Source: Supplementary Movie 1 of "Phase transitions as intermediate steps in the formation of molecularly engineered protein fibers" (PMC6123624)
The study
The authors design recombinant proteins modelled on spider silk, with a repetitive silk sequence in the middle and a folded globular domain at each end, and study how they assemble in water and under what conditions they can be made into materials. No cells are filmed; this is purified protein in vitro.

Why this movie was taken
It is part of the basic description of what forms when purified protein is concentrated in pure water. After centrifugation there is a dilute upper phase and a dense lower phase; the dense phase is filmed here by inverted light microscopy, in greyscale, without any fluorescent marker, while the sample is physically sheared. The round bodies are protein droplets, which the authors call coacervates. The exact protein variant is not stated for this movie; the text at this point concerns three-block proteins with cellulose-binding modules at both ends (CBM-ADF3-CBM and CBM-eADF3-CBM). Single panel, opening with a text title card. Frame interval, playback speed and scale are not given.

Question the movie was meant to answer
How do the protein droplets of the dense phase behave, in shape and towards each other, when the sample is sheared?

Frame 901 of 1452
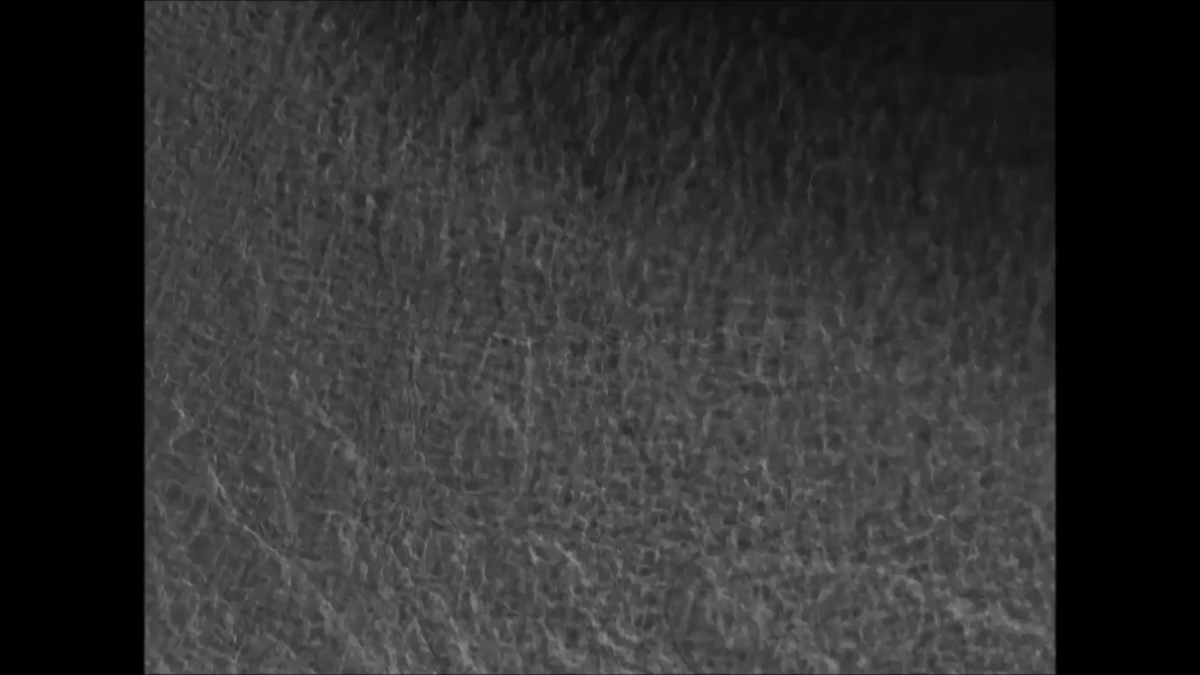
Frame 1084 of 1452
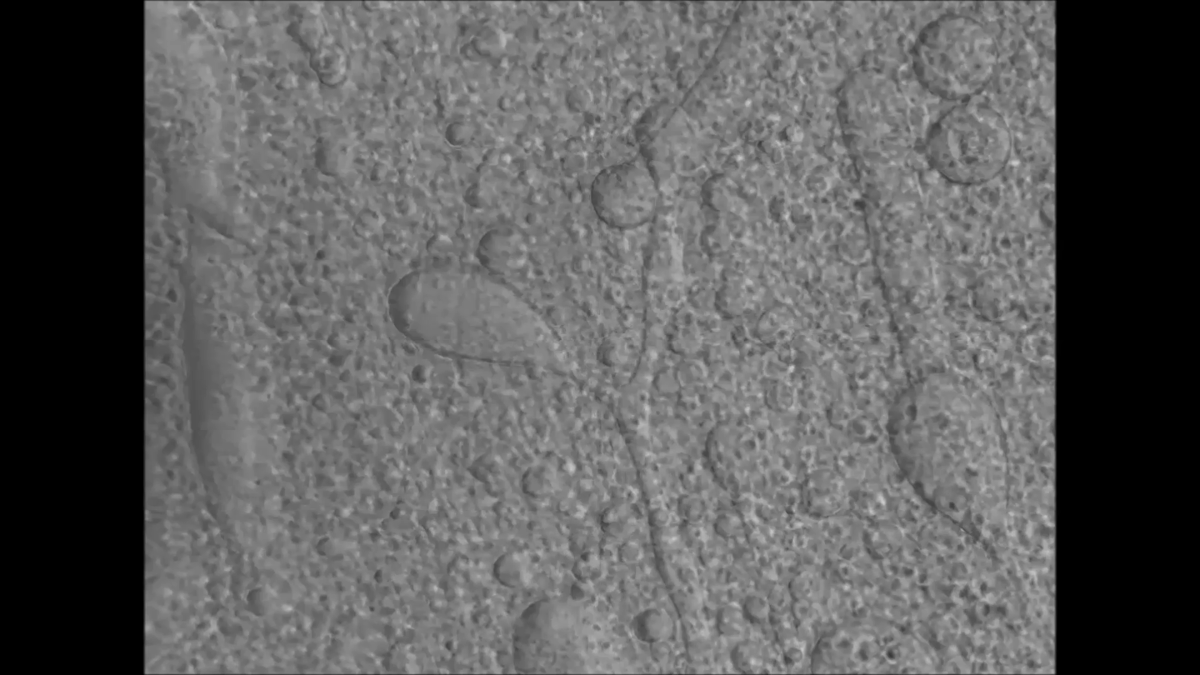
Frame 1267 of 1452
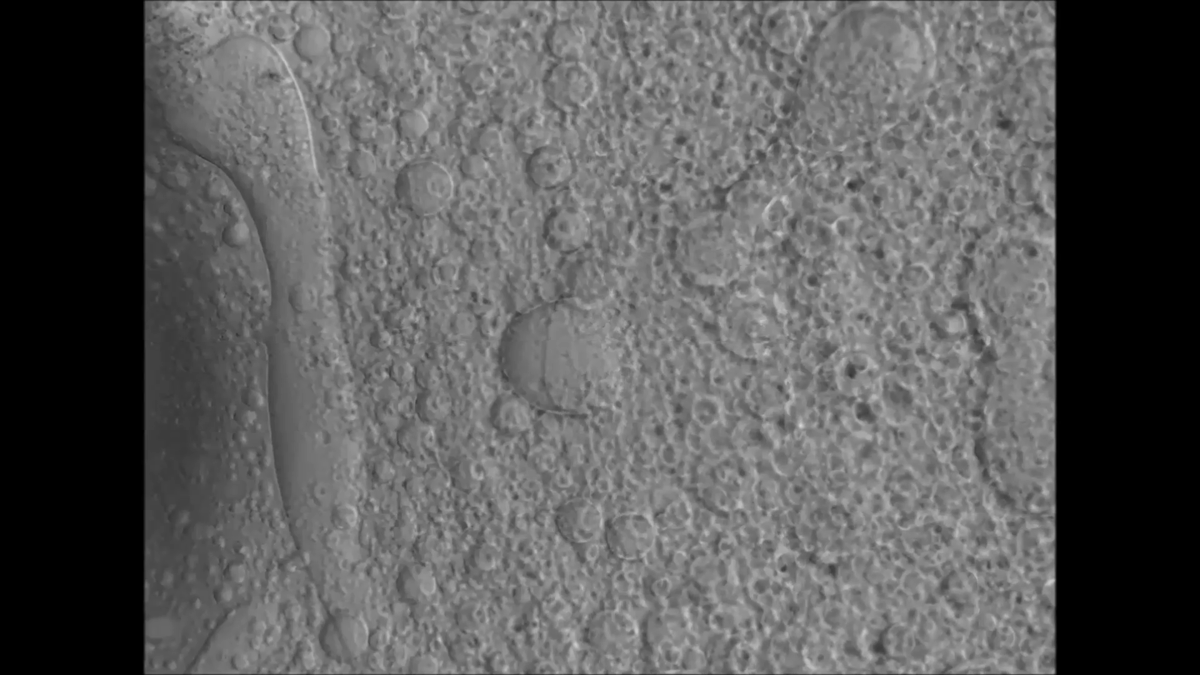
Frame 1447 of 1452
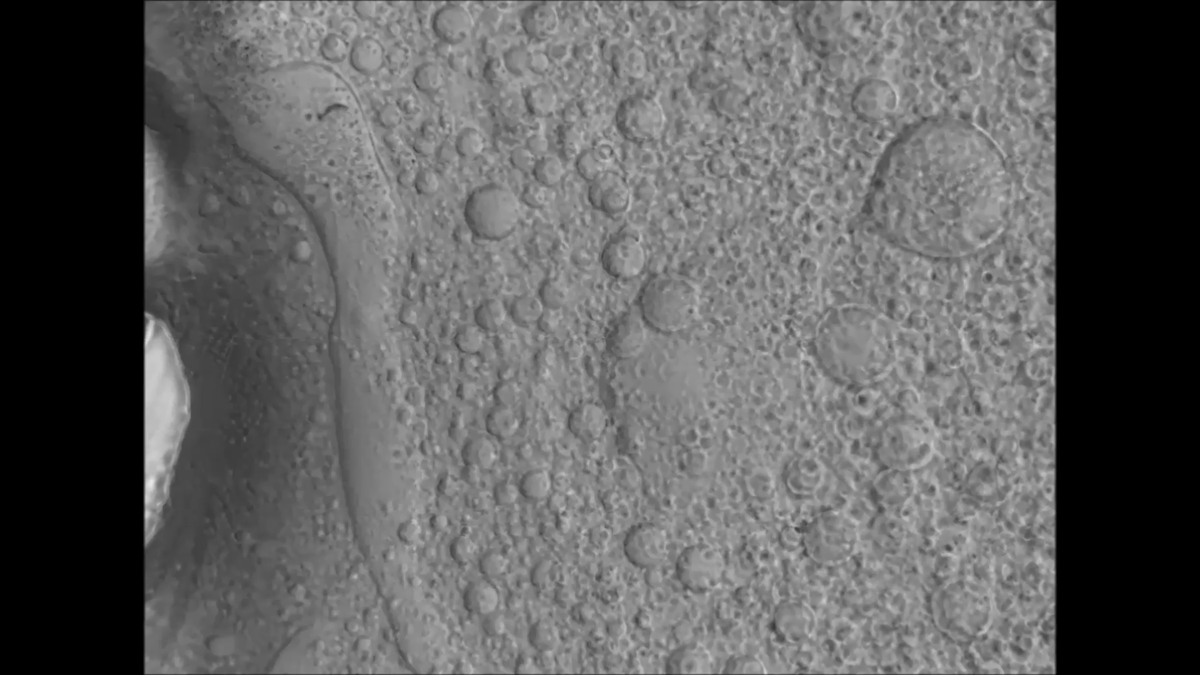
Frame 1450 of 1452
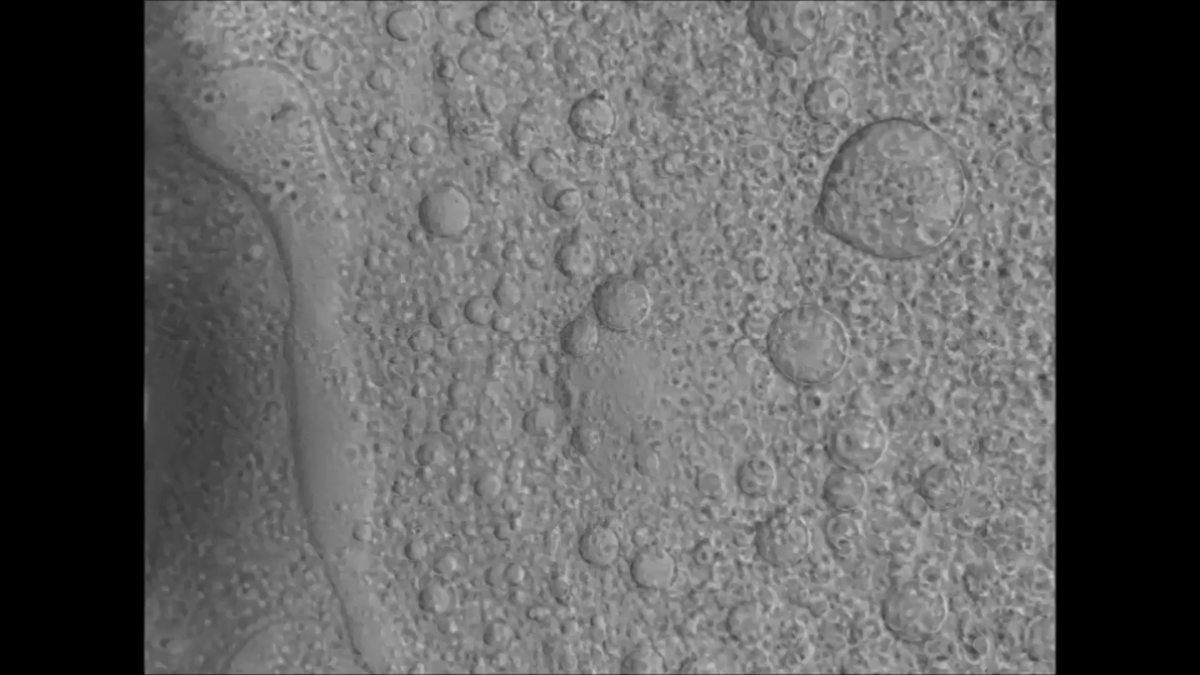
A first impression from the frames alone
A droplet that had rounded may later spread into a wide, faint patch. The droplet is compact with a clear outline at about 1201. From about 1243 to 1267 its right edge fades first, and by 1367–1447 a wider, low-contrast patch with indistinct limits occupies its place. Small droplets to its left and the bulb at the upper right are sharp at 1408–1450, so a simple loss of focus does not easily explain it. One-sided spreading on glass would flatten the droplet, widen its footprint and lower its contrast. The dense phase would then pass from free droplet to wetting film, a route not covered by the coalesce–deform–relax account, and wetting would also distort shape recovery elsewhere. The earlier notes left focus shift and spreading undecided.

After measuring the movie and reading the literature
Rounded silk droplet opens one side and recedes
One silk-protein droplet that had rounded up after stirring lost its right-hand outline while its left edge pulled back and flattened, which looks more like draining into a larger body of the same liquid than like spreading on glass, though a single flat view cannot prove either.

Two tests come first because they limit everything else. Glass contact and the presence of a second body cannot be tested in this single-plane, unscaled movie. And footprint growth, which spreading predicts, was not found: the smooth core shrinks from 4955 to 3416 px, although overlying droplets confound that measure.

What is seen, in 1 of 1 droplet: after the needle passes, a stretched body shortens to a rounded droplet by about frame 1201. Its outline then opens on the right. Against 150 random positions per frame, the right side ranks at the 100th percentile at 1201, the 88th at 1240 and near chance from 1258, while the left stays at 99-100 to 1348. Two other droplets in the clip are detected on all four sides at 1447. A third, closed by eye, is missed on one side, so the measure is imperfect. The lower edge runs off to the right and the left rim tightens, then flattens (56 to 79 px, frames 1285-1360).

The left edge also moves the wrong way for simple spreading. Between 1201 and 1360 it withdraws 36-37 px relative to each of two droplets touching it. Those two keep their sideways spacing to about 1 px but approach vertically by 15 px, so they are not a rigid frame. After 1360 the withdrawal stops and reverses by 5-12 px. A focus and brightness change at about 1360-1408 makes the final faint patch unreadable as thinning, but the outline was already open by 1258.

My preferred reading is fusion with a larger coacervate body or dense layer at another depth (about 55%). The paper's Supplementary Fig. 2f shows the same geometry when a giant droplet fuses with a bigger one. Here the partner is never outlined, so the cause is inferred. Spreading on glass (20%) and a depth or tilt effect (20%) remain open.

The event was not seen in 25 sampled droplet frames of part 1 of Movie 5. The source already reports coalescence and adhesion to glass, and later papers treat wetting of slides by condensates as a known nuisance (PMC10586374; PMC11145189). What remains new is one unexplained instance, of low interest. A focus stack or interference reflection imaging would settle it.

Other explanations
1) Spreading on glass (about 20%). For: flatter left rim, lost right edge, and the paper states droplets sometimes adhere to glass; the partial return of the left edge after 1360 would also fit. Against: the edge recedes 36-37 px while the outline is opening, and no footprint growth could be measured. No contact information exists. 
2) Focus or depth change of an otherwise unchanged or tilted body, with small droplets over its right side (about 20%). For: real focus/illumination change at 1360-1408, overlying droplets, and a closure metric that can miss a faint side (left droplet). Against: the right side is at chance by 1258 while the left rim strengthens (9.0 to 15.8, frames 1201-1348) and outside texture is nearly steady to 1348 (left region falls mildly, 4.57 to 4.05). 
3) Differential flow between depths (about 4%): neighbours do shift by 9-23 px, which is not enough in x for 36-37 px, but could add to it. 
4) Compression or splice (under 1%): change is gradual over about 100 frames.

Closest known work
PMC6123624 (source, opened): nearest. Supplementary Fig. 2f already shows giant-droplet coalescence with the same opening, flaring geometry, and Fig. 1g shows adhesion to glass. Left as new: only that one droplet which had already rounded after needle shear does this in clip 3, with the partner unseen. 
PMC10586374 (opened by keyword): condensates of ultralow surface tension wet and spread on microscope slides; other proteins. Makes the wetting reading ordinary. 
PMC11145189 (opened by keyword): common passivation often fails to stop condensates spreading; other proteins. 
PMC9364312 (opened by keyword): later silk-like proteins; only a coalescence remark found. 
PMC10061925 (search abstract only, not opened): water contact angles on engineered silk films, a different question.

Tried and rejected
First rim-closure test failed its positive control: it missed the plainly closed target at 1201 because the ellipse was centred about 34 px too low; it was discarded and rerun with corrected centres, an ellipse and a line-sensitive score. Whole-droplet phase-correlation tracking followed mixed textures, so edge positions were referred to neighbours. Circle fits on small neighbours were unreliable, so their stable size is by eye. Late left-rim fits (1408, 1429, 1447) had rms 1.3-4.3 px and were not used. Low-pass shading showed no right boundary or receiving body. The smooth-core area did not grow but is confounded. No scale or frame interval, so no rate could be compared with the published relaxation times. My earlier statement that touching neighbours kept their spacing to 1 px held for x only and is corrected here.

